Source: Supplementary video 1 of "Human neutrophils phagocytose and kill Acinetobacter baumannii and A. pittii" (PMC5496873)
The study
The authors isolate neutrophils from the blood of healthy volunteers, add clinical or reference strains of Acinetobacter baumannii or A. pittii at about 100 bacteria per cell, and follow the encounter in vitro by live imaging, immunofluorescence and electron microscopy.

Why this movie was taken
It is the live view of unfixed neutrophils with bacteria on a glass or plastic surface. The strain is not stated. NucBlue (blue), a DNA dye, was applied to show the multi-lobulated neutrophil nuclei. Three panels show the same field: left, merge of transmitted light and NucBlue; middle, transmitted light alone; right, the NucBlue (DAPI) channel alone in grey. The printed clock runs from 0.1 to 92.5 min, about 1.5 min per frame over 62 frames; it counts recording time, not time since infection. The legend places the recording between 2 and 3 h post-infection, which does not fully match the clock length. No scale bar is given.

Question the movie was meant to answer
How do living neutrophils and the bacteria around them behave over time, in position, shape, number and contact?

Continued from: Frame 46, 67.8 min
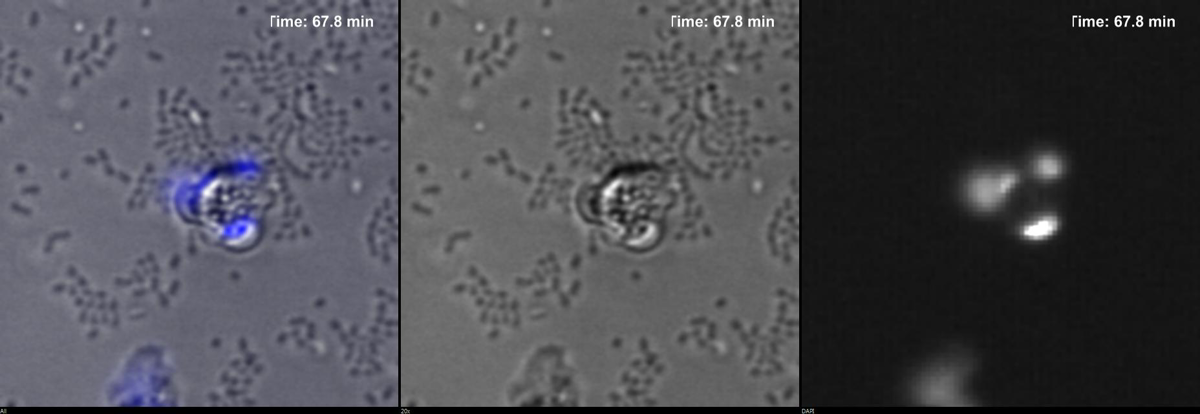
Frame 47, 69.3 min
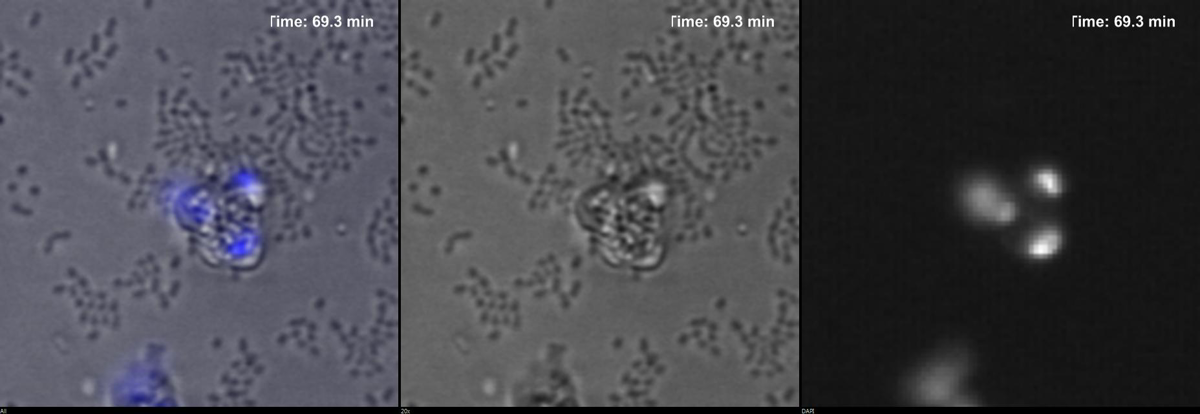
The neutrophil reverses yet again, pulling back from the cluster by about a fifth of its diameter in 1.5 min. Its granular body spreads into and past the place where the smooth knob stood, making a broad far edge. A retracting rear should have drawn in, so the knob was more probably a pressure-driven bleb that cytoplasm filled, although a quick polarity reversal could look similar. The flank bulge stays behind and a shallow cleft reappears beside it, which suggests that this part is held more firmly to the surface while myosin tension shifts the rest.

The two compact nuclear lobes retreat together with the body, whereas the blurred lobe again barely moves. The small fourth spot swings to that lobe's other side, about twice as far as the body moved, supporting a flexible link. The cluster-side lobe sharpens, probably by coming into focus. No trap is visible.

The cluster persists beside the vacated margin, and the edge neighbour changes little.

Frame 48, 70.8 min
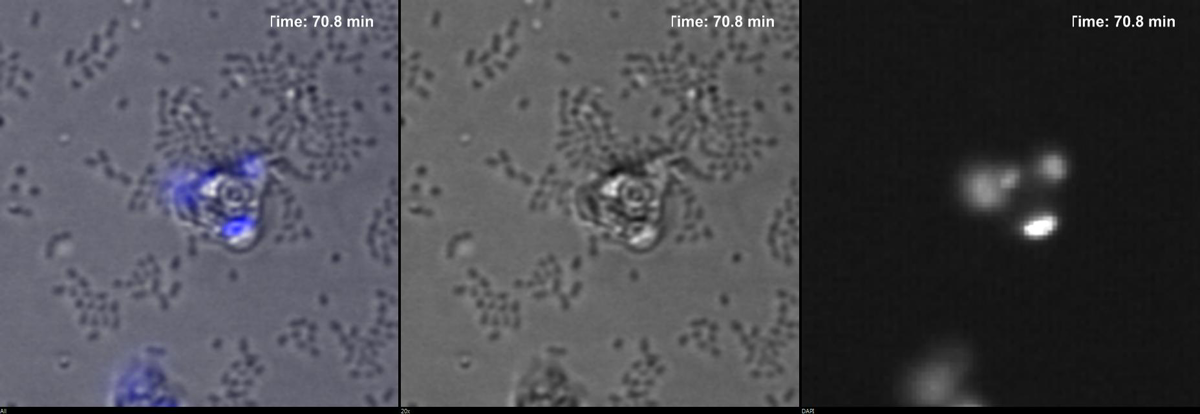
The neutrophil swings back toward the cluster and contracts into a compact triangle, recovering about a fifth of its diameter in 1.5 min. Its broad far edge draws in to a narrow, rounded end, while the side facing the rods sharpens into a thin point among them. Myosin contraction at the far end would explain the advance. The point may be an actin-driven protrusion or membrane held taut by a local attachment, and one frame cannot separate these.

The coarse speckling gives way to smoother, strongly shaded cytoplasm around a ring-like body. This could be a vacuole or large phagosome, or an optical effect of a thicker cell; no rod is resolved inside it.

The compact lobes advance with the body, and the small spot swings back around the blurred lobe, again fitting a flexible link. The far lobe brightens and tightens, through focus, compression or condensation, so apoptosis cannot be dismissed. No trap is visible.

The cluster persists, and the edge neighbour changes little.

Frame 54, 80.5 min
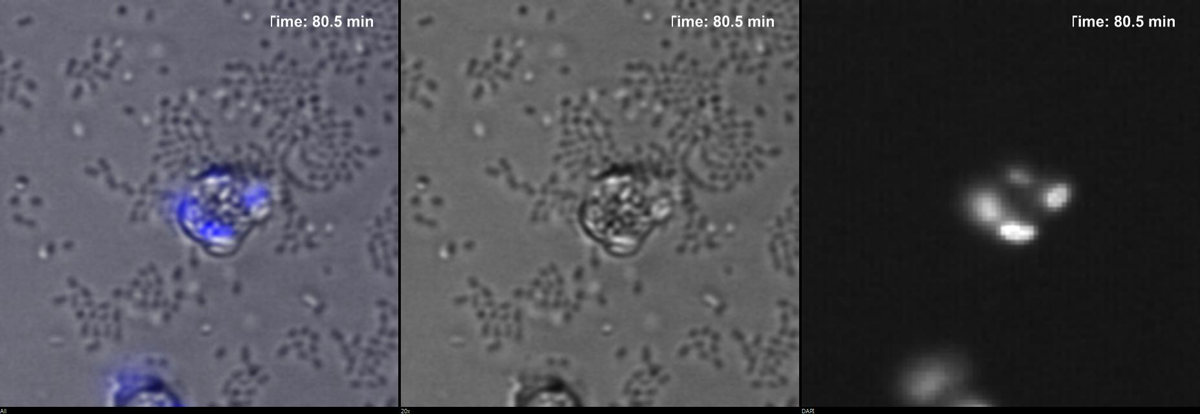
The neutrophil makes one last, smaller swing and then settles. It edges farther into the cluster by 72.3 min and backs off by about an eighth of its diameter at 73.8 min. It regains part of this by 75.3 min, then stays almost in place, so over the whole interval it neither leaves the bacteria nor advances on them. The pointed contact is lost as it rounds, but a smooth cap persists on the far side and a small bulge forms on one flank by 79 min. Cortical myosin tension probably keeps the cell round, with local pressure pushing these bulges out. Weaker polarity, fatigue or bacterial injury could explain the calmer phase.

The ring-like body gives way to coarse speckling by 77.5 min, which weakens the case for a stable large vacuole. The small fourth lobe moves from the blurred lobe toward the cluster-side one, then sits between them. The bright lobe lengthens and slides against the blurred one. This fits a flexible, four-lobed nucleus rather than shrinking apoptotic bodies; no trap is visible.

The bank of rods persists around the cell's cluster side, while ground the cell crossed early on stays almost bare where exposed. The edge neighbour rounds up smoothly by 73.8 min and holds its position relative to the bacteria.

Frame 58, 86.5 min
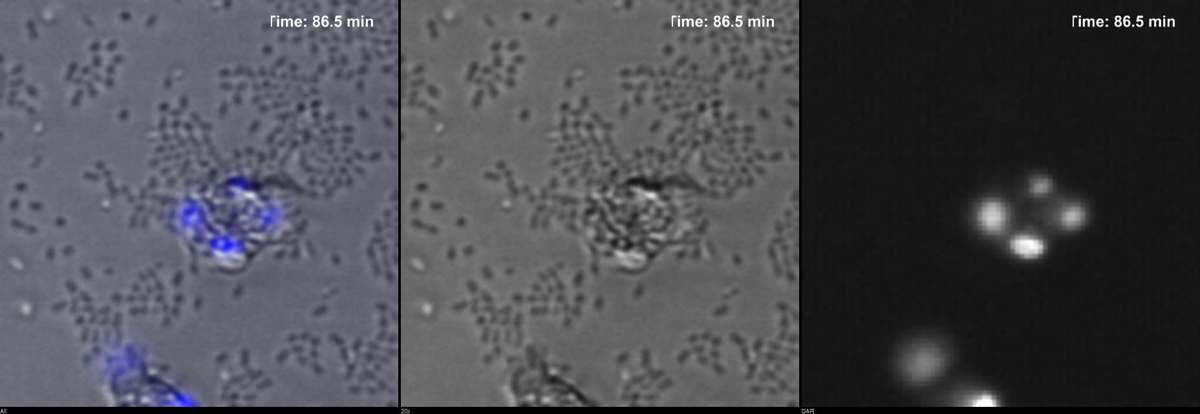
The neutrophil leaves its calm, rounded phase and loosens its outline again. At 83.5 min a thin flap stands out from the flank bordering the rods. By 85 min this side is a smooth, filled bulge, and by 86.5 min the cell is broader and ragged there, with a dark ridge along the cluster side. Renewed actin-driven spreading as cortical tension eases would explain this, though a focus shift could exaggerate the loss of the crisp edge. The smooth cap opposite the cluster persists.

The four nuclear lobes drift sideways along the cluster and slightly away from it, mostly in the last 1.5 min, and space out into a ring. The blurred lobe rounds and separates from the brightest one, while the small lobe shifts away from it. Flattening of the cell could spread linked lobes this way; early apoptotic rounding remains possible. No trap is visible.

The cluster persists. The edge neighbour becomes ragged and extends a narrow front toward nearby rods, its leading nuclear lobe moving in with it, so it remains motile.

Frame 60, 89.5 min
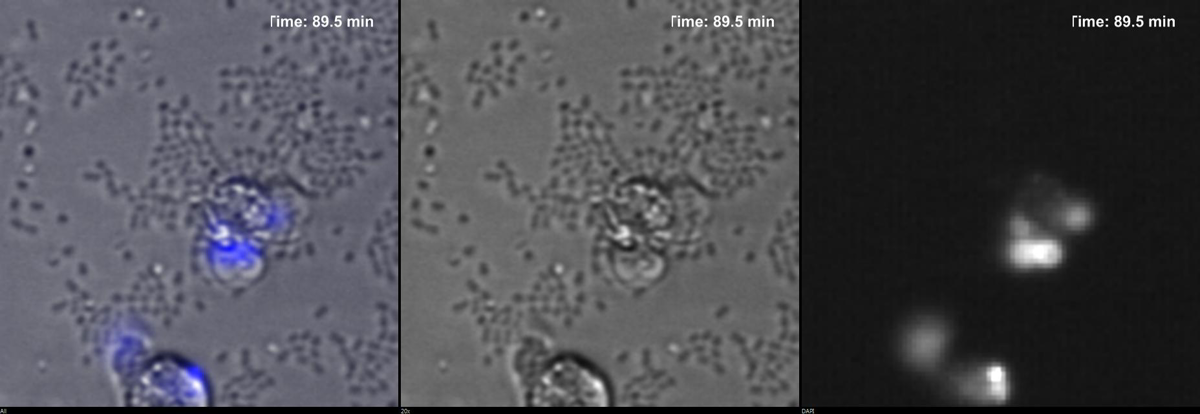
The neutrophil reorganises along an axis pointing away from the cluster. Its granular part tightens into a rounder body against the rods, while the far-side cap swells by 88 min into a smooth, rounded lobe that becomes more distinct by 89.5 min. Cortical myosin tension probably pushes cytoplasm into a weakly supported region, as in a large bleb; an early new front could look similar. The ragged spreading was therefore brief, although a faint rounded margin overlapping rods on one flank may be thin membrane.

Three nuclear lobes gather at the base of the smooth lobe. The formerly blurred lobe joins the brightest one by 88 min, then the small lobe moves from the cluster side to meet them; the fourth barely shifts. This regrouping favours a linked, flexible nucleus over apoptotic bodies, though overlap adds brightness. No trap is visible.

Rods persist along the vacated flank and in the cluster. The neighbour draws a rounded, granular body into view behind its narrow front, consistent with continued crawling.

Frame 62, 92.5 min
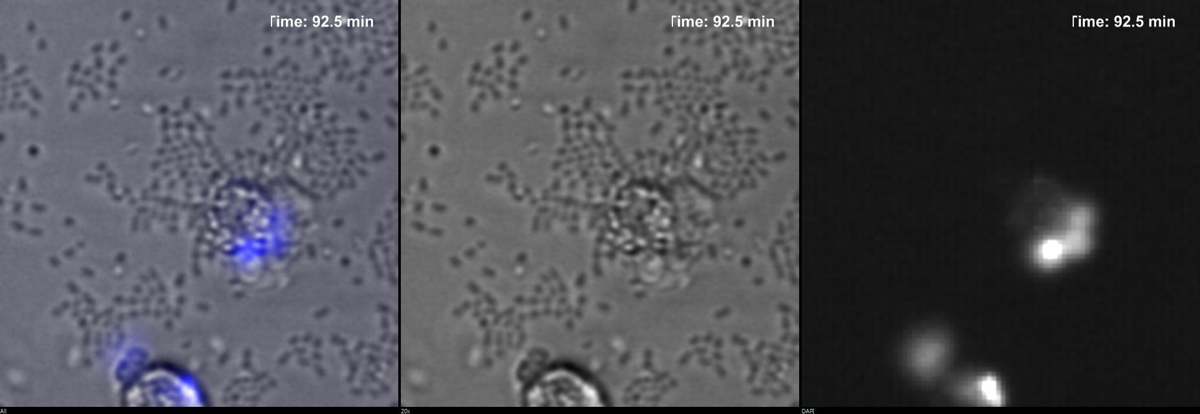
The neutrophil does not turn its far-side lobe into a new front. The lobe stays smooth at 91 min, then by 92.5 min shrinks into smaller, fainter rounded bulges while the granular body barely moves. Rebuilding of the actin cortex probably pulls a bleb back in this way, although partial defocus could add to the fading.

The nucleus rearranges faster than the cell. The small lobe merges into the bright mass by 91 min, and by 92.5 min one compact lobe joins the formerly separate one through a continuous NucBlue band along the flank. This further supports linked lobes, though overlap could bridge them. A faint, speckled NucBlue signal remains inside the granular body away from the lobes. Ingested bacterial DNA opened to the dye, blurred chromatin or granule fluorescence could give it, as free rods show none. No trap is visible.

The neighbour gives back about a quarter of its recent advance, its leading nuclear lobe retreating and its narrow front shrinking to a knob.

The recording ends with a motile neutrophil beside a dense bank of rods. The patch it overran early remains mostly bare, with two of fifteen exposed rod positions filled. Beyond its reach the bacteria have grown: an isolated group of four rods now holds about sixteen, in place. Uptake by this one cell is local and slower than growth around it.

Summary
Neutrophils crawl by coupling frontal actin assembly to myosin contraction at the rear, carrying a flexible, segmented nucleus. Here one neutrophil repolarises toward neighbouring Acinetobacter by 4.6 min and crawls over the nearer part of the cluster by 12.1 min, covering about two dozen rods. It stretches along the remaining bank until about 16.8 min and then becomes compact. As it shifts, the crossed ground emerges almost bare (37.8 min) and stays so, which is best explained by phagocytosis. A sheet extended away from the bacteria at 27–33 min is withdrawn by 37.8 min. From about 45 to 74 min the mostly rounded cell swings in and out of the bank by about a fifth of its diameter, with a passing cleft at 64.8 min and a probable bleb at 67.8 min. It then calms, loosens at 86.5 min, and forms a smooth lobe that shrinks by 92.5 min. Its nuclear lobes keep rearranging, while chromatin stays compact without a visible DNA trap. Bacteria outside its path meanwhile divide, so the field fills despite local clearance.

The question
Largely answered for behaviour. The living neutrophil approaches, overruns and removes nearby bacteria within minutes, then changes shape and position at the edge of the rest without visibly eroding it. Of eight original rod positions re-exposed at 37.8 min none was filled, and of fifteen at 92.5 min two were, while most positions in an untouched part of the cluster were still filled at 37.8 min. Uptake is the likely cause, in line with other work on human neutrophils and A. baumannii [PMC7703911], but no cup, internal rod or killing is resolved, and some rods may have been pushed aside or carried. Settling adds lone rods, but division is clear in isolated groups: one grows in place from four rods at 0.1 min to about seven at 27.3 min and sixteen at 92.5 min, roughly two doublings. With one fully followed cell, an unstated strain and no matched control, why uptake slows is unknown.

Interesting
Clearance accompanies the early crawl (4.6–12.1 min), while the later swings at the margin (45–74 min) remove no rods visibly. The cell may be full, its polarity unstable, or bacterial injury may limit it. The contrast is clear; its cause is uncertain. Untreated neutrophils in a companion movie are also mostly round and shift about, so rounding and wobbling need not require bacteria. Actin and myosin reporters, with live, killed or no bacteria, and a count of ingested rods would test it.

Nuclear lobes move independently, yet merge and separate repeatedly (27.3, 69.3 and 92.5 min). Thin chromatin links probably make the nucleus deformable. I am fairly confident of the rearrangement, less so of the links, because lobes also overlap and change focus. Faint speckled NucBlue signal within the granular body at the end could be ingested bacterial DNA. Three-dimensional DNA imaging with labelled bacteria and a nuclear-envelope marker would separate these, and annexin V with a membrane-impermeant DNA dye would check for apoptosis and traps.

Rods in expanding groups stay separated by fairly regular gaps (57.3 and 92.5 min). A capsule could hold them apart; in other work heavily encapsulated A. baumannii bound less complement C3b and resisted macrophage uptake [PMC9521736]. The spacing is visible, the capsule a guess; surface repulsion or twitching are alternatives. The early clearance argues against strong resistance here. Capsule staining, capsule and pilus mutants, and inside–outside bacterial labelling would test spacing and uptake.

